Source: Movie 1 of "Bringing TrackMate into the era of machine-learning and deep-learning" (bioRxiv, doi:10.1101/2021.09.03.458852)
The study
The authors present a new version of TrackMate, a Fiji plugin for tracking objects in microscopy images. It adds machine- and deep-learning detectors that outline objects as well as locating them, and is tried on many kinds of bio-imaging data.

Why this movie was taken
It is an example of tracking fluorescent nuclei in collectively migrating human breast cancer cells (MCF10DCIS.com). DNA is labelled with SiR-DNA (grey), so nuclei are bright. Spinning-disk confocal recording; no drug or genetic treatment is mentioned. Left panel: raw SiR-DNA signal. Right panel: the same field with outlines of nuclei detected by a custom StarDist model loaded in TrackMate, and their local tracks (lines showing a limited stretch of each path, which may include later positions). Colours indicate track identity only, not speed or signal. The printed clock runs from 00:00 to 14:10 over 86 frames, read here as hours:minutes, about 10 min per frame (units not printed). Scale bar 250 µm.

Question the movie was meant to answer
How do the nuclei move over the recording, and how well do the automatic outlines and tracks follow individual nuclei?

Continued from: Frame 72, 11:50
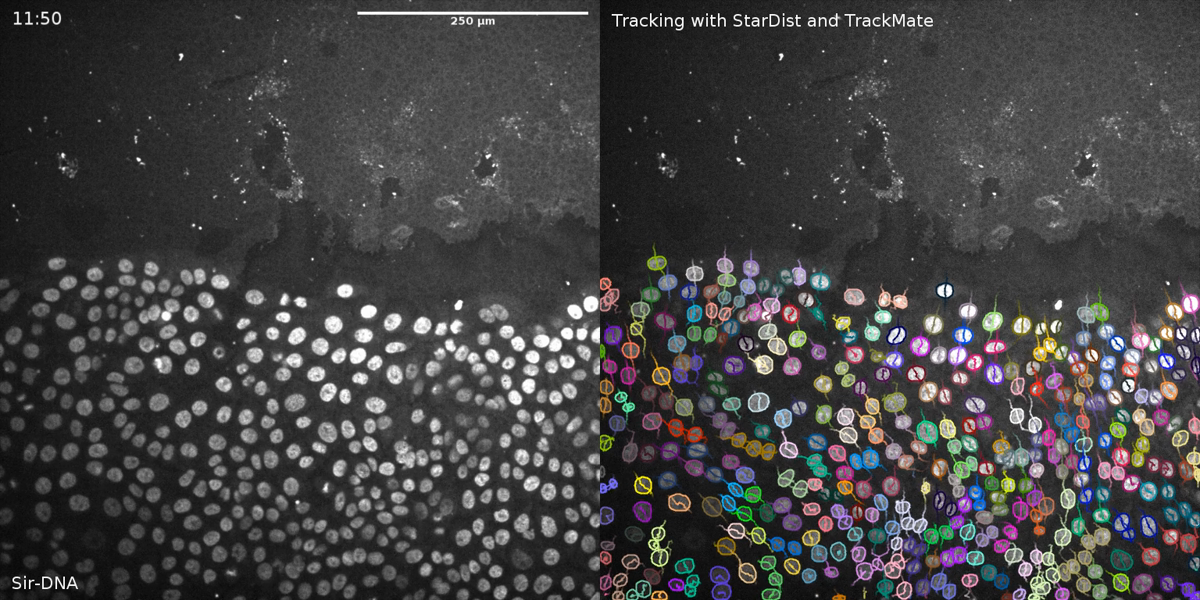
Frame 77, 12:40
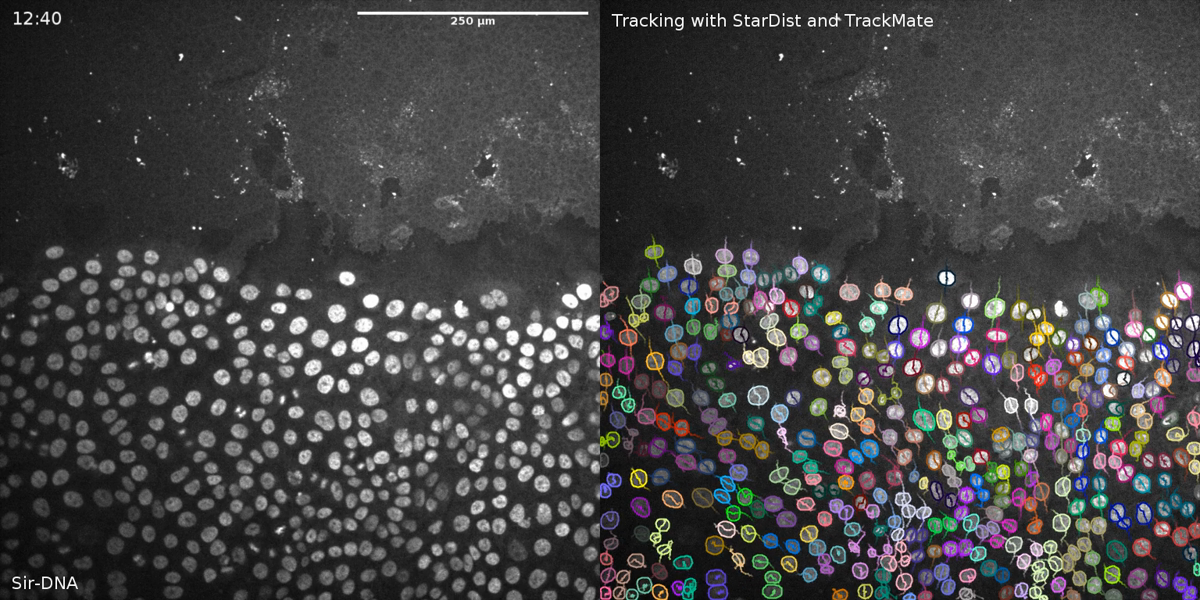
The sheet is still advancing without a break, and newly divided cells take part in that advance. The sister nuclei formed at the flank margin by 11:50 drift a few µm further apart along the edge while both move roughly 8-9 µm into the gap, suggesting that the daughters re-spread and resume migration within about an hour.

Division continues among the followers. Several rows behind the flank, a large nucleus collapses to an irregular mass by 12:00, is a plate at 12:10-12:20 and becomes two separate masses by about 12:30, consistent with prometaphase, metaphase and anaphase. Other bright plates and close pairs deeper in the sheet suggest further mitoses.

Crest nuclei mostly gain about 8-13 µm and the front nucleus beside the flank about 14 µm, but the slow large flank nucleus gains only about 5 µm, still without condensing. On the flatter front, one of the daughter nuclei born at 11:00 reaches a bright piece of debris that has lain fixed on the substrate since 00:00, touching it by about 12:30. By 12:40 the two overlap as a single bright body that the tracker leaves unoutlined, so the cell seems to be moving over the obstacle rather than around it.

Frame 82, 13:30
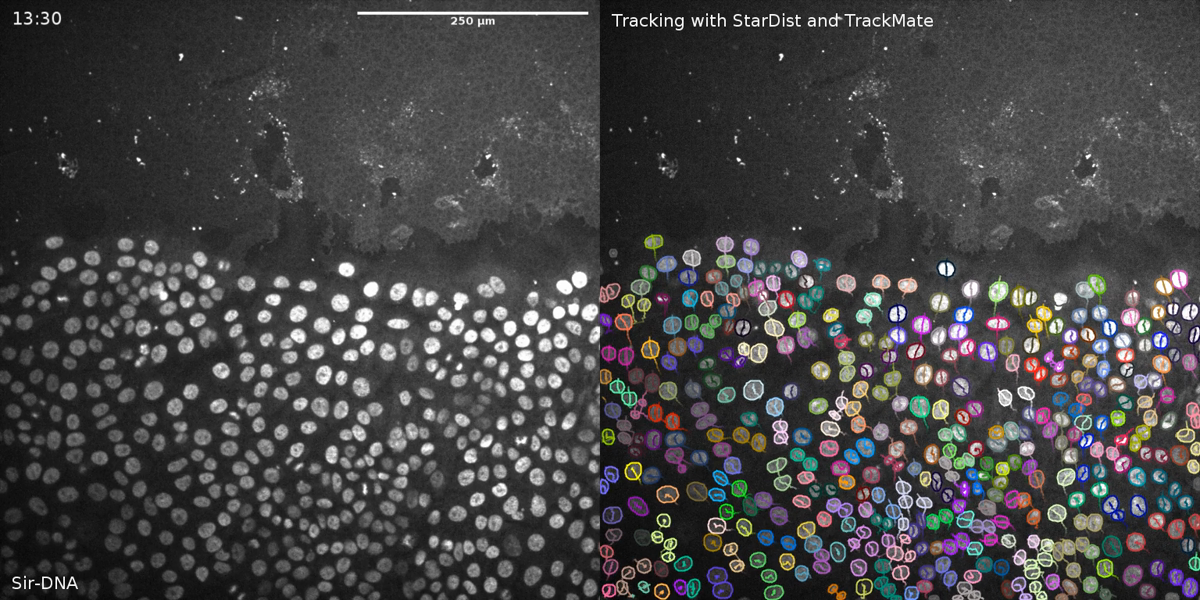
The sheet keeps advancing intact while a cell at its margin divides. At the shoulder where the bulge meets its flank, an edge nucleus condenses into a ring at 13:00, narrows to a plate at 13:10-13:20, and by 13:30 is two parallel masses just drawing apart, consistent with prometaphase, metaphase and anaphase onset. A few rows behind the flatter front, another nucleus is a plate at about 13:00 and a close pair by 13:30 under one track, probably anaphase. Rounding cells at either depth leave no visible break, so neighbours apparently keep the sheet sealed.

Crest nuclei gain about 10-12 µm and those on the flatter front about 9-21 µm, so the flatter front is catching up with the bulge. The slow large flank nucleus now gains about 10 µm, in line with the crest, so its lag was temporary.

On the flatter front, the daughter nucleus that had merged with the debris passes over it. By 13:20-13:30 the nucleus lies ahead, still unoutlined, and the bright debris reappears behind it at its original place. An edge cell can thus travel over a fixed obstacle without stopping or leaving the front, although the tracker loses it there.

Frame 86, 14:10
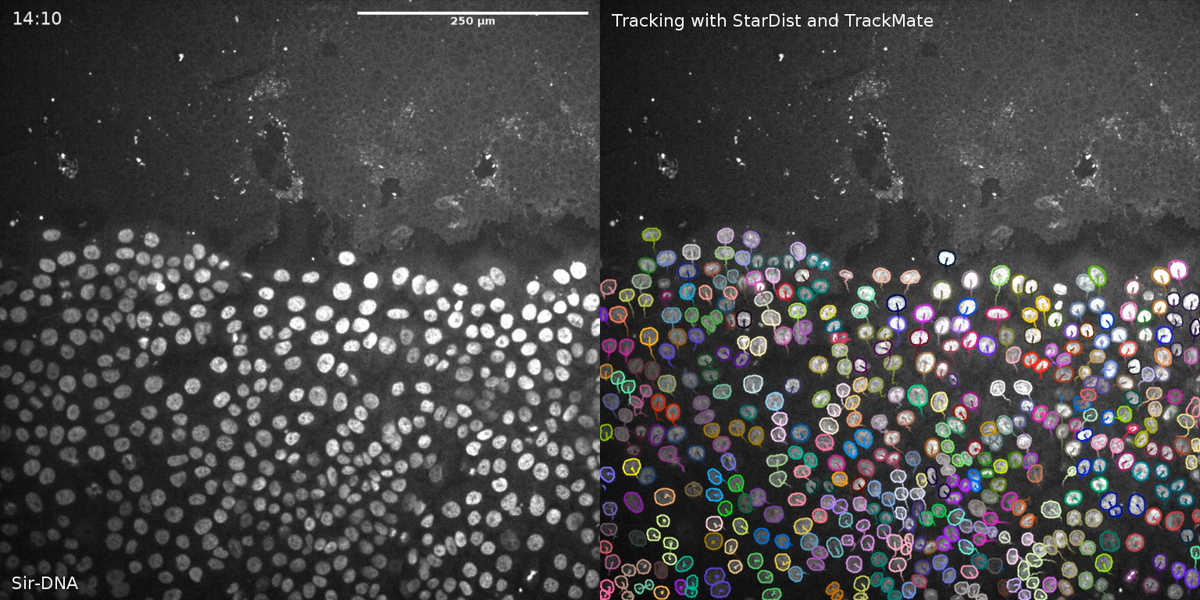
The sheet ends the recording still migrating as a connected body, with no visible front-wide slowdown despite continuing divisions at its very edge. At the shoulder, the chromatin that began to part at 13:30 is two separate masses at 13:40 and two small rounding nuclei by 14:10, still at the margin and under one track identity. Right beside it, the large flank nucleus that had lagged from about 10:00 to 12:40 turns coarse at 13:40, condenses at 13:50 and is a metaphase-like plate at 14:00-14:10. Its lag may have been part of approaching mitosis, but it had regained speed before condensing, so that remains a guess. Farther along the flank, the older sister nuclei still advance together at the edge.

Over 40 minutes crest nuclei gain about 7-10 µm and those on flank and flatter front about 7-16 µm, around 13 µm per hour typically. Tracks now only trail behind, because no later positions exist.

Followers keep cycling: several rows behind the flank, a nucleus condenses at 13:40-13:50 and becomes a plate by 14:00. On the flatter front, the edge nucleus that crossed the fixed debris is now clear of it but still unoutlined, so the tracker has not recovered that cell.

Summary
MCF10DCIS.com cells migrated as a connected sheet into open substrate for the whole recording. From 00:00 to 14:10 front nuclei advanced roughly 175-220 µm, about 14 µm per hour, and followers streamed the same way, on average less far the deeper they lay. No lasting hole opened, which fits active crawling by followers coupled through junctions, although protrusions, forces and junctions are unlabelled. A broad bulge led the flatter front by about 70 µm at first and about 60 µm at mid-movie, but by only 20-35 µm at the end, so the front levelled out as the flatter stretch caught up. Cells divided throughout, at every depth: plates and parting pairs are present at 00:00, two edge cells divide at the bulge crest within the first 50 minutes, and further edge cells divide at about 08:50, 11:00, 11:20 and 13:30, all with daughters that stay in or near the front. One nucleus in the bulge shrank and left focus at about 06:10, and bright fragments gathered nearby from about 07:20, probably a cell death that did not visibly disrupt migration. Division adds cells, but the sustained forward movement of individual nuclei shows that migration drives most of the advance.

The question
The movie answers how the nuclei move clearly, and how well they are tracked only partly. Frames 00:00, 05:30, 09:10, 11:50 and 14:10 show steady forward movement, nearly straight at the margin and more oblique or sideways in places deeper in the sheet. Outlines fit most interphase nuclei, and many front nuclei keep one identity throughout. Dividing mothers and daughters usually share a track, as at 07:10 and 11:50. Failures occur where chromatin is condensed or objects touch: at 00:40-00:50 one crest daughter is assigned to the neighbouring division, and from about 12:50 an edge nucleus passing over bright debris loses its outline and does not regain it. Without manual annotation, and with only local tracks drawn, missed detections and identity swaps cannot be counted.

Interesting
First, edge cells repeatedly divided without leaving the front, from the crest in the first hour to the shoulder at 13:30. Neighbours may hold the margin while a cell rounds up. I am confident of the divisions but not of the mechanism; labelling E-cadherin and actin, with traction microscopy, would test it.

Second, one round, very bright nucleus in the bulge stayed compact for all 14 hours and travelled with its neighbours, too long for a normal mitosis. It may be a dead cell carried or engulfed by the sheet, separate from the cell that fragmented behind it. I am moderately sure of death in both; a caspase reporter, a membrane label and z-stacks would help. SiR-DNA can itself cause DNA damage and G2 delay (PMC5962532) and, with light, anaphase bridges (PMC10509460), so an unstained or low-dose control would matter.

Third, two large flank edge nuclei slowed for a time, one to 5-6 µm in the hour before 09:10 and the other to 4-5 µm per interval from 10:00 to 12:40. Both recovered and then entered mitosis, at about 10:50 and 13:50. Late cell-cycle changes in adhesion might slow an edge cell, but two cases prove nothing; a cell-cycle reporter with traction maps, across many edge cells, would test this against uneven follower support.

